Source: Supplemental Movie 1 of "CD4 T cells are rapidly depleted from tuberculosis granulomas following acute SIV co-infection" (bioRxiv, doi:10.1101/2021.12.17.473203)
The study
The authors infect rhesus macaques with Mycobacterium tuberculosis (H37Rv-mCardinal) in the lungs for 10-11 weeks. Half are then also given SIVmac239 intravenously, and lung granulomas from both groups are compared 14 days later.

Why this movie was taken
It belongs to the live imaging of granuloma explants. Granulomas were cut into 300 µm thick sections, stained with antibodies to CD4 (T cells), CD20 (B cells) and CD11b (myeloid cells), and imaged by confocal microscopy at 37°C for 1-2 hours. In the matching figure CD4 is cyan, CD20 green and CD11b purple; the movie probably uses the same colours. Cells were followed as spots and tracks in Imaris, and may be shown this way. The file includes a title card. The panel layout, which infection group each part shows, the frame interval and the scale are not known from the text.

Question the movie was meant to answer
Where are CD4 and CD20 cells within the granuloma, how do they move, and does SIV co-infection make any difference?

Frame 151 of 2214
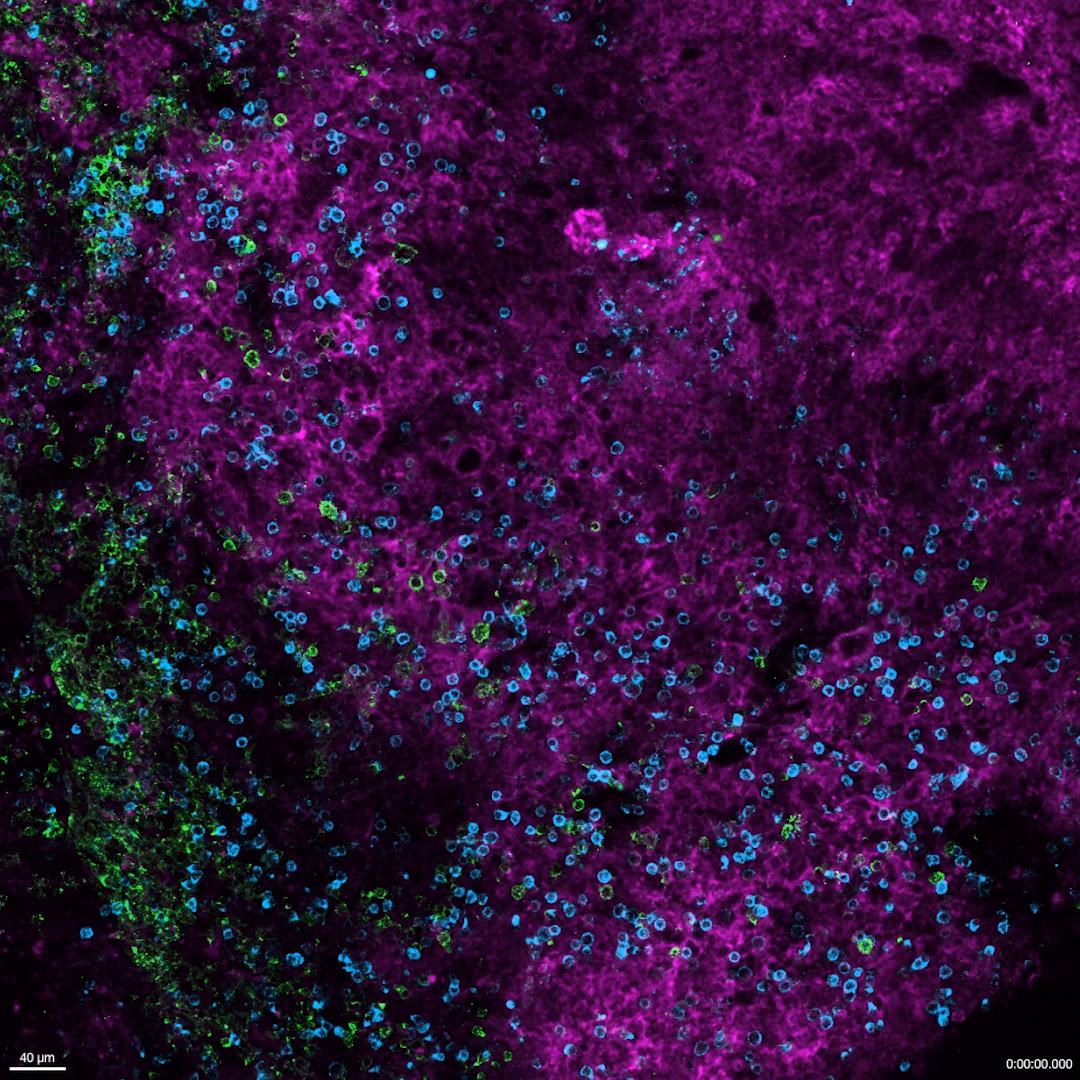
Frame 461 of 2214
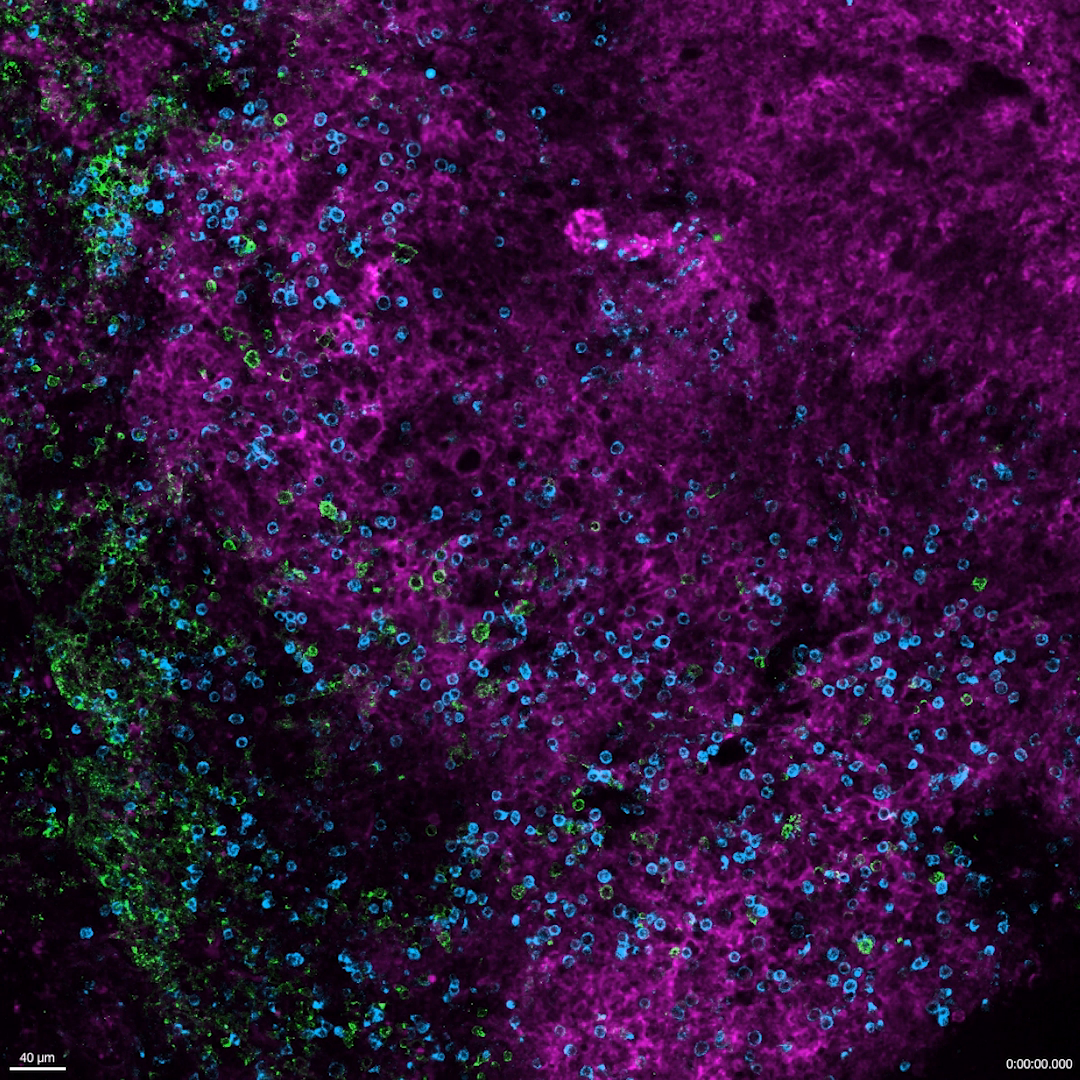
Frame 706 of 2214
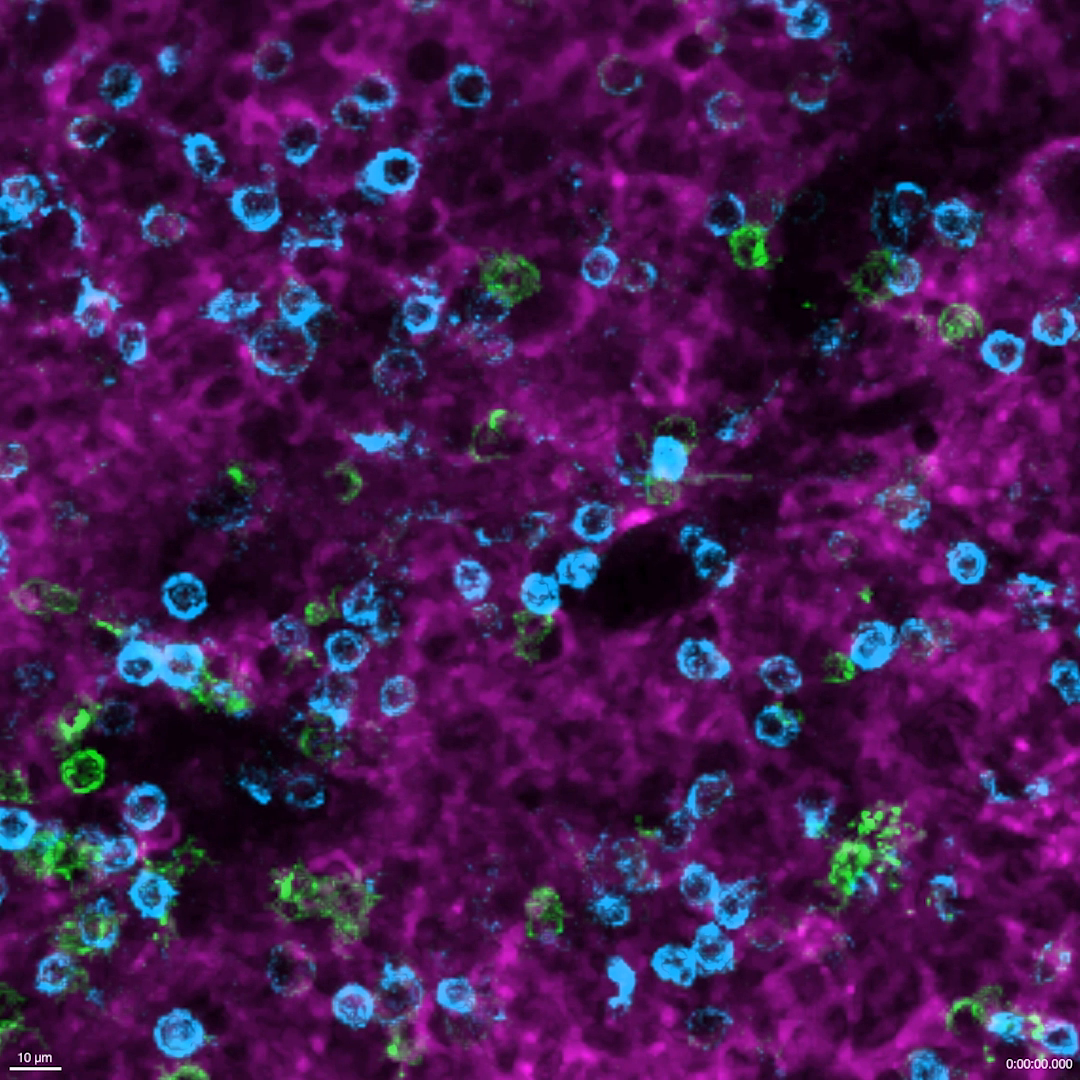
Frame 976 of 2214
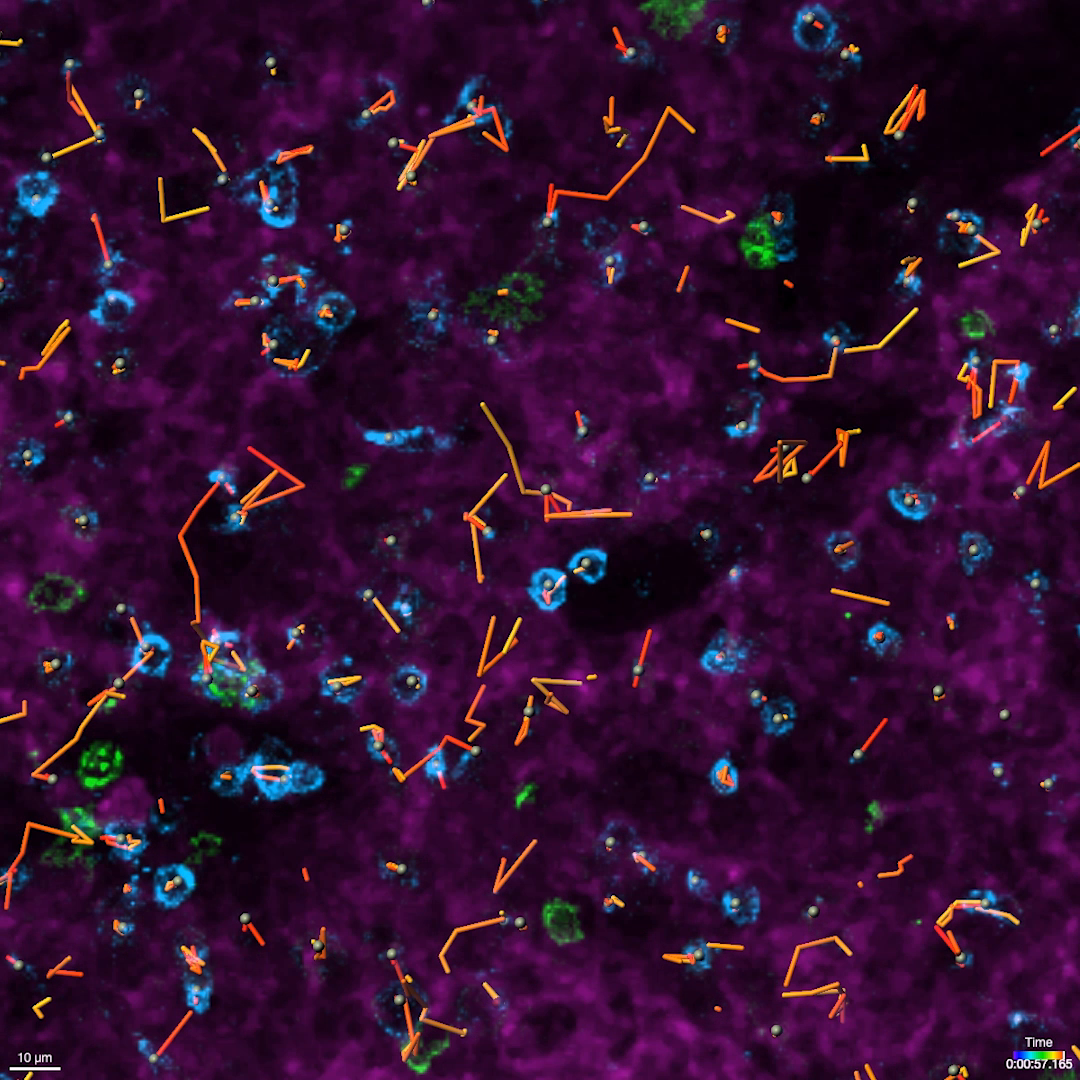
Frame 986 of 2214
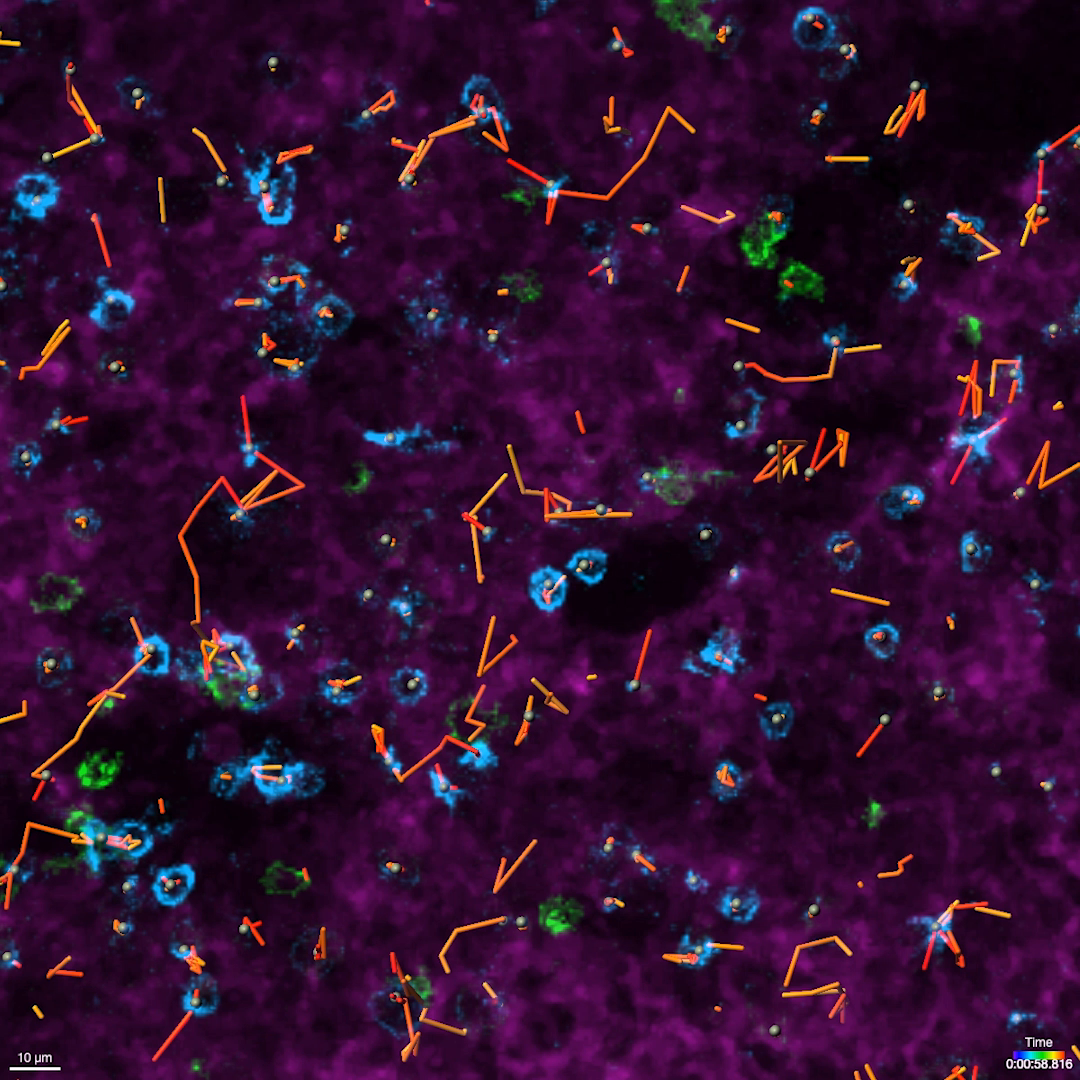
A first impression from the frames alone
CD4 scarcity under SIV looks least severe inside B-cell tissue. Frames: CD20 cells fill the GrALT in both sections. CD4 cells crowd the SIV-free cuff and GrALT, but under SIV they are rare outside the GrALT and its edge; earlier estimates gave roughly a threefold difference in CD20-rich tissue and more than tenfold elsewhere. Knowledge: acute SIV spares many naive CD4 cells, and follicles can shelter infected T cells. Inference: the GrALT may hold naive or otherwise less susceptible cells, retain survivors, or act as a viral refuge. Each group is one section, and the core and cuff proportions differ.

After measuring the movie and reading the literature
SIV spares CD4 cells around B-cell tissue
In one SIV-infected tuberculosis granuloma compared with one SIV-free one, helper T cells are about twenty times scarcer in the lymphocyte cuff but only about five times scarcer in the B-cell clusters and equally so in the tissue beside them; the source paper already reports milder loss in B-cell clusters across many granulomas.

What cannot be settled comes first. The movie has one section per group, each wide view a held still. More granulomas, and staining for naive, CCR5+, CXCR5+, CD8 or SIV-RNA+ cells by region, are needed for the group claim and for any cause; none can be run here. A further test went against the narrow claim that sparing belongs to B-cell tissue.

Part of the observation holds. With each view calibrated on its own scale bar, the SIV-free section has equal CD4 density in GrALT and cuff (105 cells, 1804/mm2; 510 cells, 1719/mm2). The SIV section has 17 cells (382/mm2) in GrALT and 15 (87/mm2) in cuff. That is 4.6-fold against 19-fold, and the direction survives changes of threshold, size filter and outline. Display gain alone is unlikely to shift a within-image ratio from 1.05 to 4.4.

Part does not hold. Tissue on the same flank but outside the GrALT shows the same 4.6-fold difference (74 v 27 cells), though it is CD20-poor. The rim just outside the SIV GrALT is as dense as the GrALT, and one of its two GrALT patches has no counted CD4 cell. Against all non-core tissue outside GrALT the comparison fold drops to 9.8; a cruder mask shows slight GrALT bias without SIV. So the pair shows severe loss in the cuff and milder loss in and around the GrALT.

The finding is the source paper's own. The abstract states that CD4 cells are preferentially lost from core and cuff relative to B-cell-rich regions; Fig 5d-e plots significant falls in core and cuff, none in GrALT, and a higher GrALT share. Fig S5 shows the gating, with no class for tissue beside the GrALT. These are track numbers and shares, not densities, and CD20 share in GrALT also trends up.

Cause is untested. The authors note that SIV RNA is densest in GrALT and propose weaker cytotoxic killing there. SIV-specific CD8 cells are fewer in lymph-node follicles at day 14 (PMC6445460). Loss of CCR5+ eomes- Th1 and Th1* cells favours differing susceptibility, but those cells were not located, and naive cells were left out.

Verdict: observation partly confirmed; interpretation partly supported; already in the source paper. Only a one-pair caution about GrALT specificity remains, so interest is low.

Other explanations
1. Milder loss on the whole outer flank, not GrALT as such (vessel, airway or edge tissue). For: equal fold outside GrALT outlines, dense rim, empty upper patch. Against: the paper's 3-region group data show no significant GrALT fall, but they had no separate class for tissue beside the GrALT. 45% for this pair.
2. Sampling or architecture. For: one section each; CD20 track share in GrALT also trends up under SIV, not significantly (Fig S6b); Fig 5d-e gives share and number, not density per GrALT area. Against: core and cuff counts fall on their own. 35% as a substantial contributor.
3. Display scaling, depth, staining. For: different magenta gain, ragged cyan cells. Against: one gain cannot easily shift the within-image ratio from 1.05 to 4.4; regional staining depth was not tested and could. 15%.
4. Naive cells in GrALT (first reader). Plausible from general knowledge; untested, since the subset analysis took CD95+ cells only. 25% as a contributor.
5. Relocation into GrALT. For: CXCR5+ share rises. Against: GrALT density is itself lower, so no net accumulation. 15%.
6. CD4 loss from the surface of infected cells, or CD4+ myeloid cells. One cyan-white dendritic patch outside GrALT; no CD3 stain. 10%.

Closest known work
Nearest, opened: the source preprint 10.1101/2021.12.17.473203 (no PMC id found in search); same finding and experiment over many granulomas. It differs by counting tracks, not density. Left as new: only the one-pair caution that CD20-poor tissue next to the GrALT shows the same fold. PMC6445460, opened (passages): SIV-specific CD8 cells 57% lower in lymph-node follicles at day 14; same time point and candidate mechanism, different tissue, no tuberculosis. PMC7419014, opened (passages): Mtb/SIV granulomas in macaques; no regional CD4 comparison in the passages read. PMC6794453, not opened: review of CD8 exclusion from follicles.

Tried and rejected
Automatic CD20 mask: outside class mixed core with cuff; kept as a contrary check. My first reading, sparing specific to GrALT in the movie, was narrowed after the patch, rim and flank counts. Display gain as main cause: unlikely from within-image ratios. Close-up tracked views not used for density, since they are chosen fields. Tests that could not be run: more granulomas, CD3, CD45RA, CCR5, CXCR5, CD8 or SIV RNA in the same section. Journal version searched, not among results.

